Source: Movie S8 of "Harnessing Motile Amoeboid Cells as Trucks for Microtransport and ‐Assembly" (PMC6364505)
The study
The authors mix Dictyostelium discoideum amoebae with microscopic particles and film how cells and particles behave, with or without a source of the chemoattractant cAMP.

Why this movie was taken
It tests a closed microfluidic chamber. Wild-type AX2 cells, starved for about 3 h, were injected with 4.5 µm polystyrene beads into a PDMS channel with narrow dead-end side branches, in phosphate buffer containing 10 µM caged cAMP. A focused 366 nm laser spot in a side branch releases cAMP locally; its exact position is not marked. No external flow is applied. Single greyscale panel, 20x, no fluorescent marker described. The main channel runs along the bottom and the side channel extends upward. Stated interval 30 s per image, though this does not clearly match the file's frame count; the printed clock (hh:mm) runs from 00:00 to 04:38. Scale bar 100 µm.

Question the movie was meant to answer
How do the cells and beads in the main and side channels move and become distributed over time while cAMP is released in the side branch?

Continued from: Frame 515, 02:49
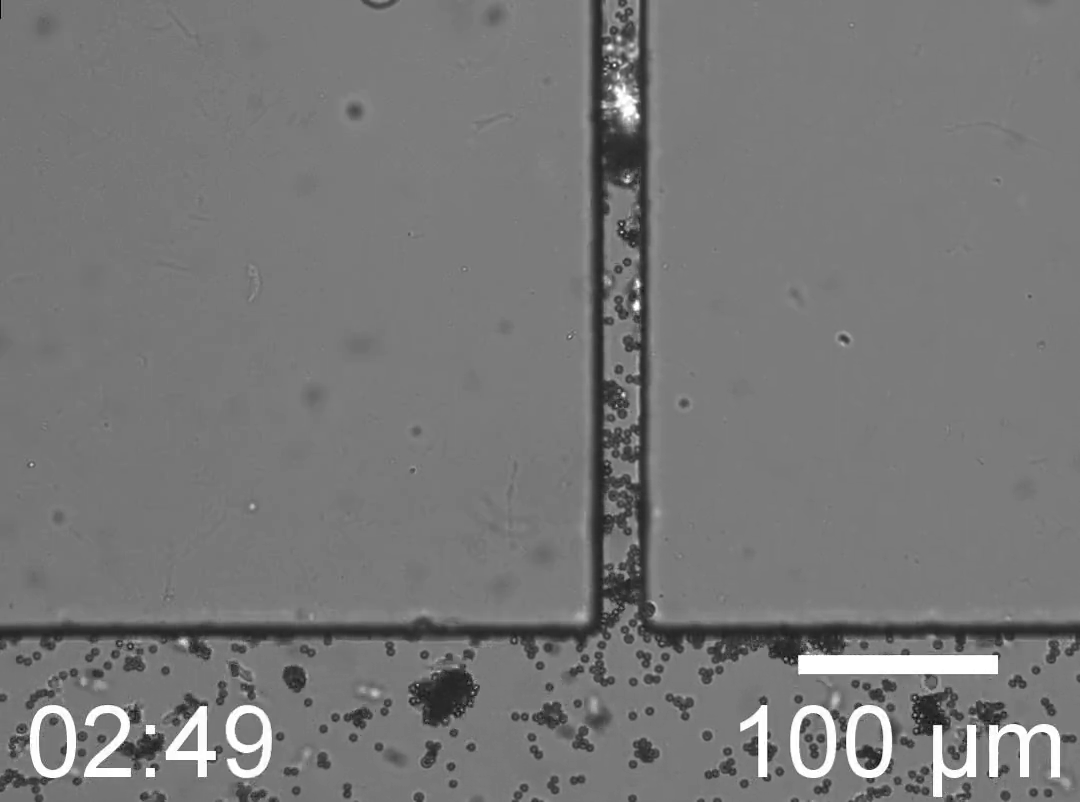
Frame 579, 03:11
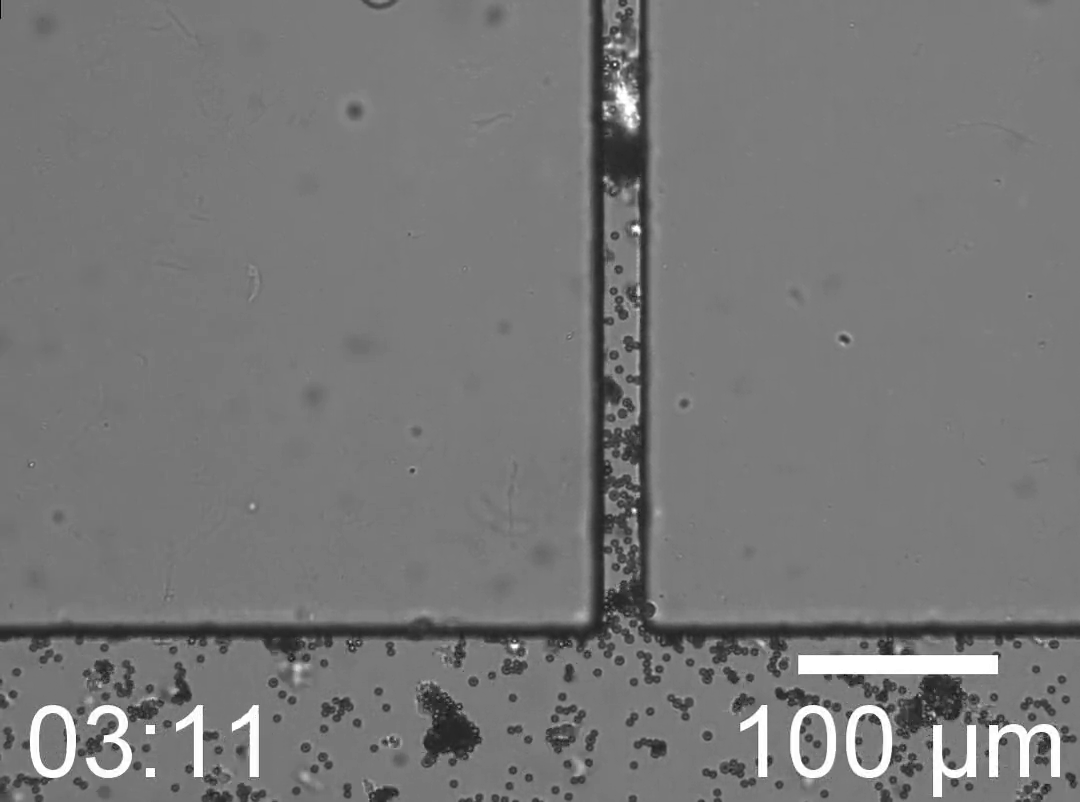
The cells in the branch are finishing the delivery already under way, while those at the mouth pull their clump in and then lose the gain. The small cell-bead group ahead climbs about 20–30 µm and joins the plug by about 02:57. A slender bright cell reaches the plug's rear by 03:00, and another follows more slowly, about 200 µm inside by 03:11. The aggregate still holds near 260 µm, so the inward guidance and the gathering point persist, whether uncaged or relayed cAMP now dominates. Single beads lower down largely stay put.

The mouth clump tightens and is drawn from about 22 to 35 µm inside by 02:55, then slips back to roughly 13 µm by 03:02 and stays near 15 µm. Probably its few cells cannot hold the load, or pull on one another rather than inward.

In the main channel, cells bring the abandoned clump to the wall by 02:51, away by about 20 µm at 02:55, back against it by 02:57, and off again by about 25 µm by 03:05, with pale cells protruding from its wallward side. Such reversals suggest competing pulls or shifting local signals. They weaken the idea that the wall guides it, and this active mass makes no steady progress toward the source.

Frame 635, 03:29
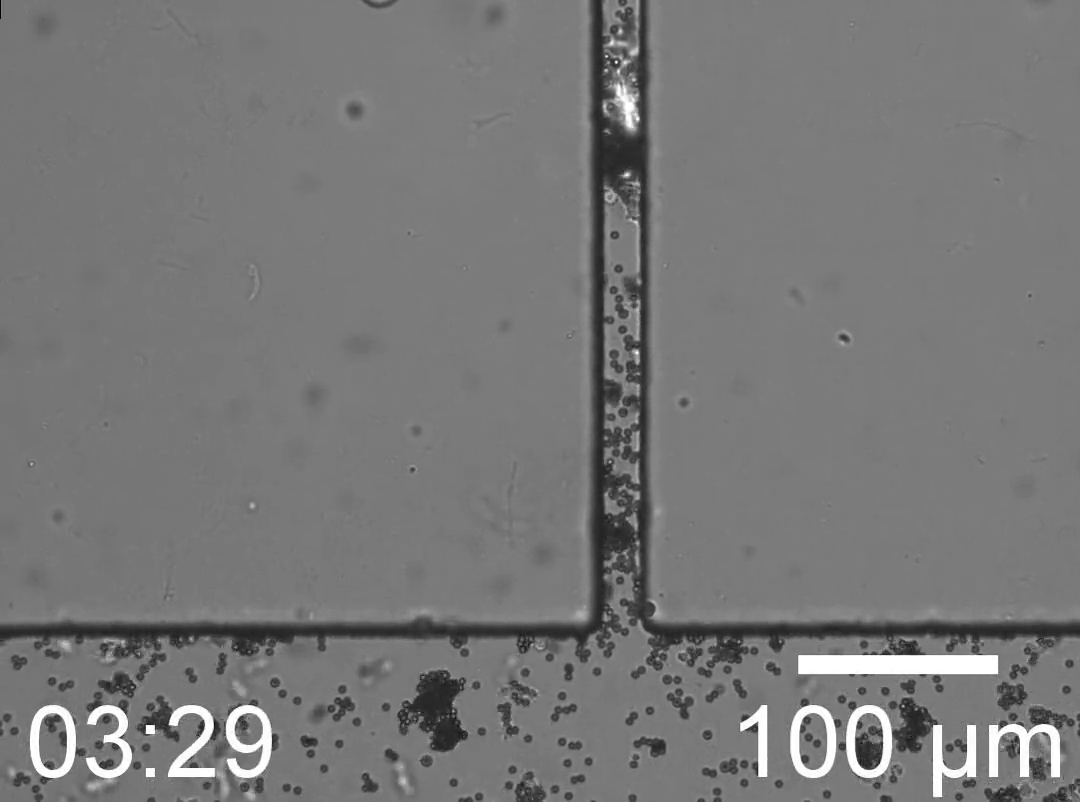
The cells restart the mouth clump, but their pull gives only a short burst. It stays about 15–20 µm inside until 03:17, then advances to about 50 µm by 03:20, near 10 µm per minute, and stops there until about 03:26 before slipping back some 5–10 µm by 03:29. It leaves fewer beads behind it, while many beads ahead stay in place. A burst at crawling speed followed by a stall and slip fits too few, intermittently pulling cells better than a lost inward signal, though bead crowding ahead could also resist it.

The aggregate still holds near 260 µm. From about 03:20 pale cells and a few beads form a tapering tail behind its plug, reaching about 205 µm, and by 03:28 bright and rounded cells sit in it. Late arrivals probably collect there because the plug blocks the way.

In the main channel, cells split a small clump from the abandoned mass at 03:17. An elongated cell protrudes from it at 03:23, yet by 03:26 it has rejoined the mass. Breakage and re-fusion without progress toward the mouth support local attraction, probably relayed cAMP plus adhesion.

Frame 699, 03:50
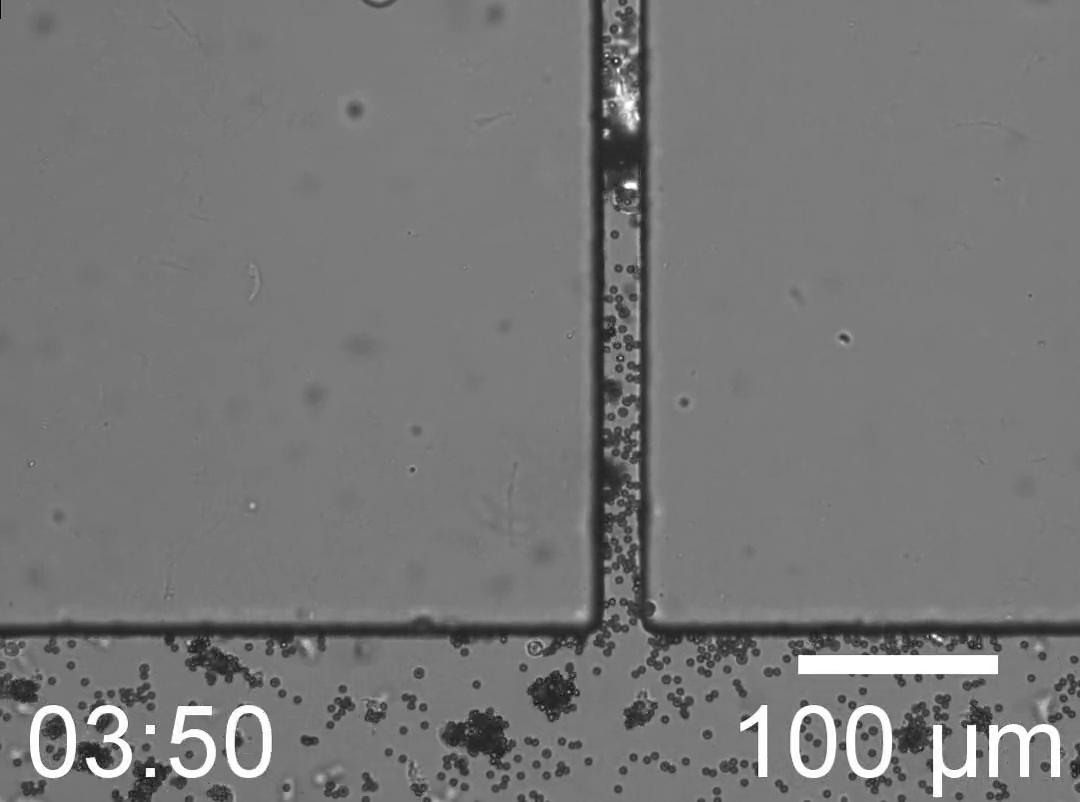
The amoebae resume net movement toward the mouth, first by breaking up their load. The abandoned mass only bends and reshapes until about 03:42, shifts roughly 25 µm mouthward by 03:43, stretches, and by 03:46 tears in two. The leading piece gains another 40 µm or so at about 10 µm per minute, a crawling pace, while its partner and the single beads nearby stay put. Its cells are probably freed from competing pulls, so my earlier suggestion that local attraction held this mass is weakened, though local wandering remains possible. It then slows about 40 µm from the mouth.

Inside the branch, cells pull the mouth clump from about 40 µm at 03:30 to roughly 67 µm by 03:36, then it creeps to 75 µm, again an intermittent, weakly powered haul. Farther in, a small cell-bead group climbs from about 110 to 150 µm between 03:42 and 03:50, past beads that stay, so inward guidance persists for small groups.

The aggregate still holds near 260 µm. Behind its plug, the pale tail shortens and the bright, rounded cells remain, so these late arrivals have probably lost polarity where the plug blocks them, though light stress could also round them.

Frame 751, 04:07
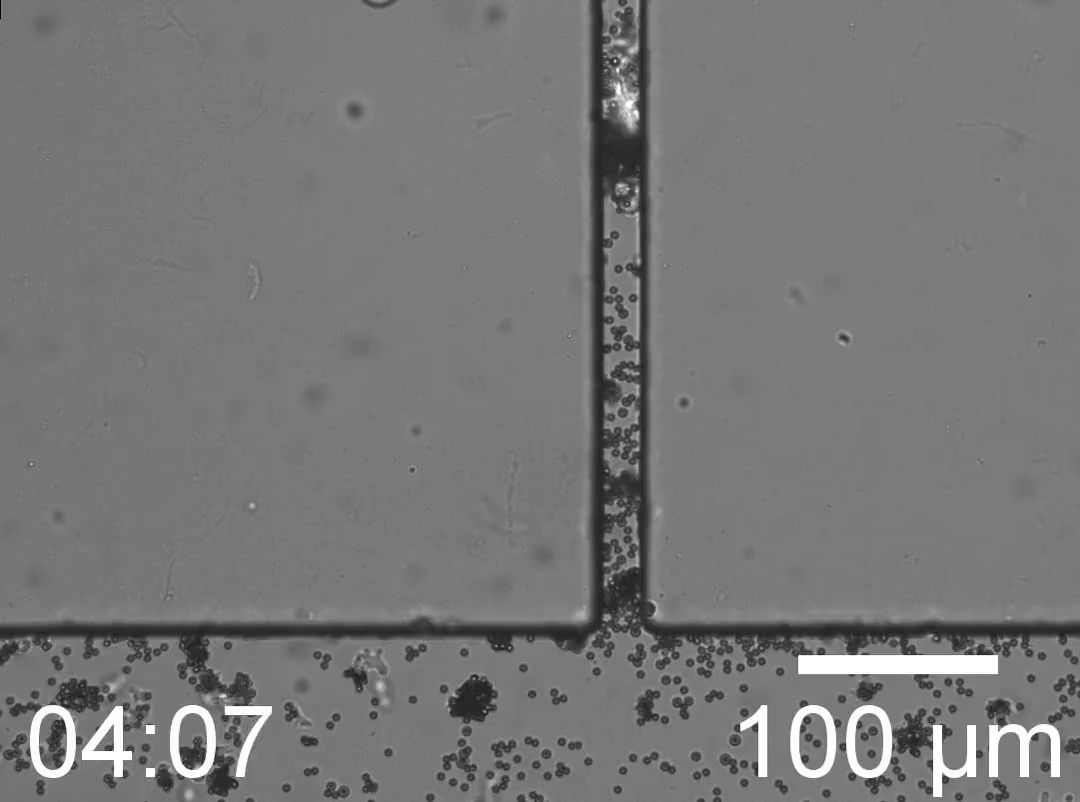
The amoebae resume bulk delivery from the main channel: the smaller mass freed by the recent split now enters the branch. It edges toward the mouth until 03:56, backs off about 12 µm by 03:59, then stretches toward the mouth's corner by 04:01. Its centre shifts about 40 µm by 04:04, near 14 µm per minute, before slowing to about 5 µm per minute and ending roughly 20 µm inside at 04:07. Probably its cells pulled together once polarised toward the mouth, then met resistance from the confining walls and beads ahead. This late entry suggests that inward guidance still reaches the main channel, though local wandering could have started the approach.

The partner mass only rounds up and shifts about 17 µm wallward, so a shared current is unlikely.

Inside, the earlier clump spreads across the branch near 70–75 µm without advancing, while the small cell-bead group farther in keeps climbing, at about 4 µm per minute, to roughly 190 µm by 04:01. The aggregate holds near 260 µm. Guidance therefore probably persists along the branch, with cell traction still limiting the larger loads.

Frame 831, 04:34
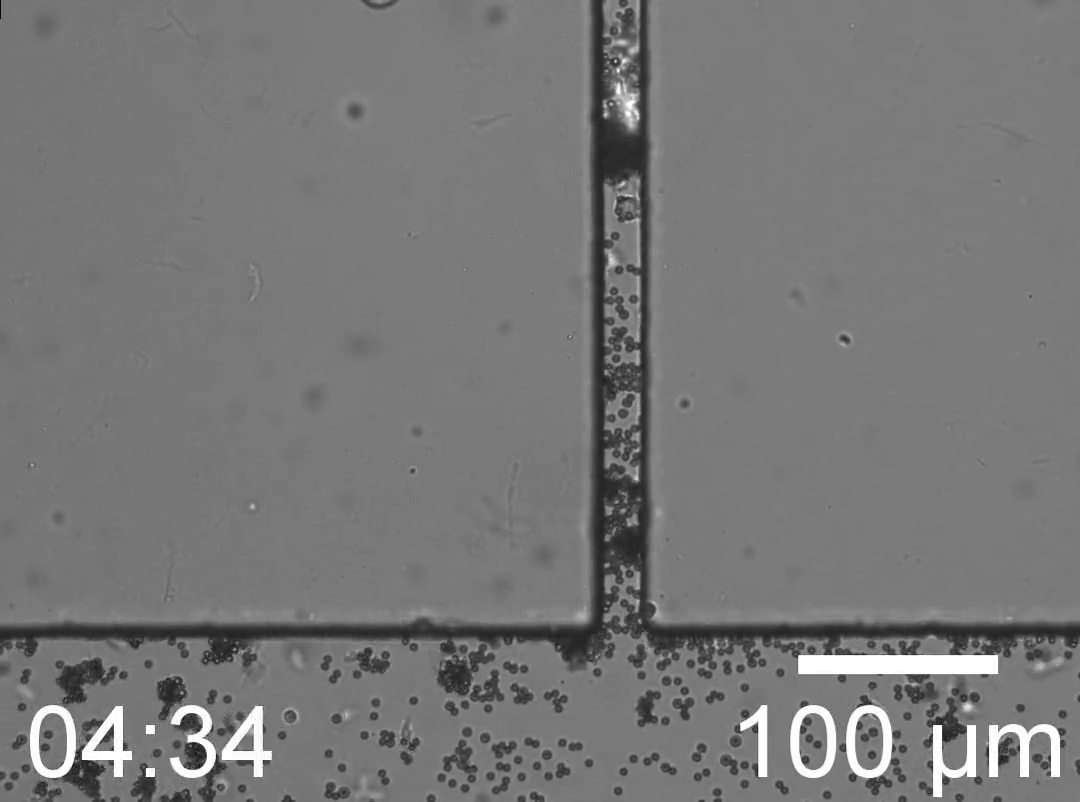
The amoebae repeat the pattern of splitting their load before part of it moves on. The partner mass stretches to the wall by 04:16 and breaks between 04:21 and 04:23. The piece nearer the mouth moves along the wall at about 8 µm per minute, reaching the mouth's corner by about 04:27, and stays there. The remnant is smaller and no nearer the mouth, with loose beads around it that it probably shed. A second split followed by mouthward movement supports release from competing pulls and persisting guidance, though the wall could also steer so short a move.

Inside the branch, the newly entered mass gains about 15 µm by 04:12, then slows to a near stop around 40 µm, just behind the unmoved clump at 70–75 µm. That queue strengthens the case for crowding as well as weak traction. Bright, bead-free cells still slip between the stranded beads, from about 80 µm to 190 µm by 04:34 at roughly 4 µm per minute, so unburdened cells remain guided.

The aggregate holds near 260 µm. The bright cell-bead group behind its plug separates slightly instead of merging, so arrivals no longer compact into it. Elsewhere in the main channel, cells only regroup beads locally.

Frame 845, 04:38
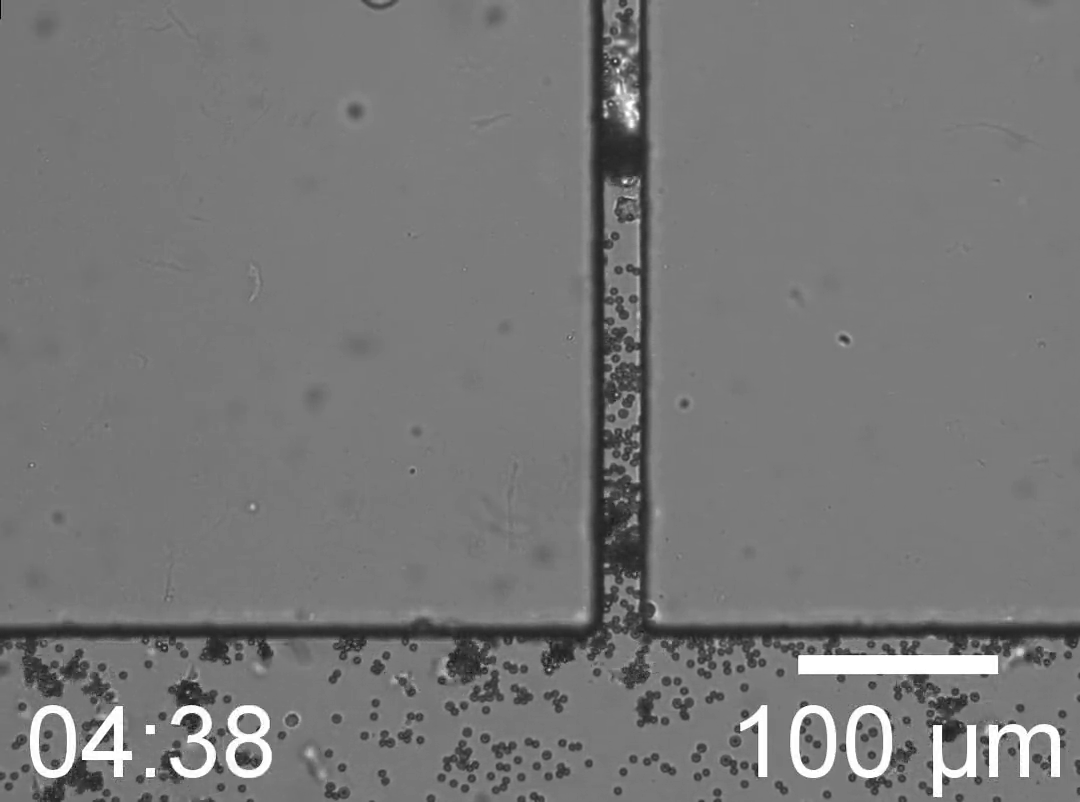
The amoebae end the recording still motile but no longer hauling together toward the source. The cells at the mouth's corner carry their load about 10 µm back along the wall, while the remnant behind them approaches by about half as much. Inside the branch, the upper clump slips back about 10 µm, from about 70 to near 60 µm, closing on the load behind it. Both pairs draw together, so relayed cAMP and adhesion between neighbours probably now compete with the distant gradient. A pull by the rear cells or slack traction could also explain the slip, and it weakens my view that crowding alone held that clump.

Farther along the wall, cells split a clump, and the fragment moves about 20 µm mouthward, while another mass loosens and moves away. Such opposite movements again exclude a shared current.

The aggregate and plug hold near 260 µm. Overall, cells concentrated beads at a persistent gathering point, fitting chemotaxis to released cAMP, but stranded many along the way.

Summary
Starved Dictyostelium amoebae act as small tractors: they crawl with pseudopods, bind beads by membrane adhesion, and drag them along. The uncaged cAMP probably guides them, with relay between cells. At 00:00 beads lie scattered, including in the branch. By 00:22 cells crawl and reshape bead masses, and by 00:46–01:00 cell groups converge on the mouth. They haul the first bulk load inside by 01:11 at about 4–5 µm per minute, with cells in front and cargo behind. A first lone cell passes 260 µm at about 00:33, but from 00:50 others stop near there, one of them coming back from the deeper end at 01:01–01:06. From about 01:40 the leading convoy stops there too, and by 02:41 later loads have merged into a dense bead plug behind this aggregate. Afterwards transport is intermittent. Cells pull, stall, slip back, shed beads and split masses, yet another load enters by 04:07 and lone cells or small groups keep climbing. At 04:38 the aggregate and plug persist, while stranded beads fill much of the lower branch and neighbouring groups draw together. Cell traction, adhesion and load therefore probably limit delivery as much as guidance does.

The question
The movie answers this partly. It clearly shows redistribution: cells carry beads from the main channel into the branch (00:46–01:11), concentrate them near 260 µm (02:41), and leave many more beads in the lower branch than at the start (dark, bead-covered area in the first 120 µm rises from about 10% to about 60%). Many beads remain in the main channel, without a consistent march toward the mouth. Neighbouring beads that stay put and groups moving in opposite directions argue against flow. The cause is less certain: a fixed gathering point approached from both sides fits chemotaxis to released cAMP better than wall guidance, and in a film of the same study without a local source, cells gather beads into many scattered clumps instead. But the laser position is unmarked, cAMP is not visible, and there is no unilluminated branch for comparison. Relay, confinement and self-aggregation could contribute.

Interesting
1. Cells gather where a bright feature already sits at 00:00, near 260 µm. It keeps its place and brightness for the first 50 min, and in another laser movie of the study the spot shows as a steady glow from the first frame, so it is probably the laser spot; a device feature is not excluded. Either way it makes aggregate brightness a poor measure of cell number. Confidence is moderate; move or switch off the laser, with labelled cells.

2. Masses often split before part of them advances (00:36, 00:53, 01:17, 03:46, 04:22). Breakage may release cells from opposing pulls or lighten the load. I am fairly confident of the pattern, less of the cause. Track labelled cells and measure traction while varying bead number and adhesion. Substrate adhesion falls about tenfold in the first 6 h of development, when SadA mutants no longer differ from wild type (PMC4172474), so changing the bead coating or using talA mutants would be more telling, and this fall might also add to the late bead loss.

3. Late arrivals stop behind the plug and round up (from about 03:28), without compacting into it by 04:34. The plug may block passage, or cAMP there may have become flat or degraded; light stress is also possible. Confidence is low. Image a cAMP-pathway or PIP3 reporter, use relay-deficient cells, and compare lower laser doses.

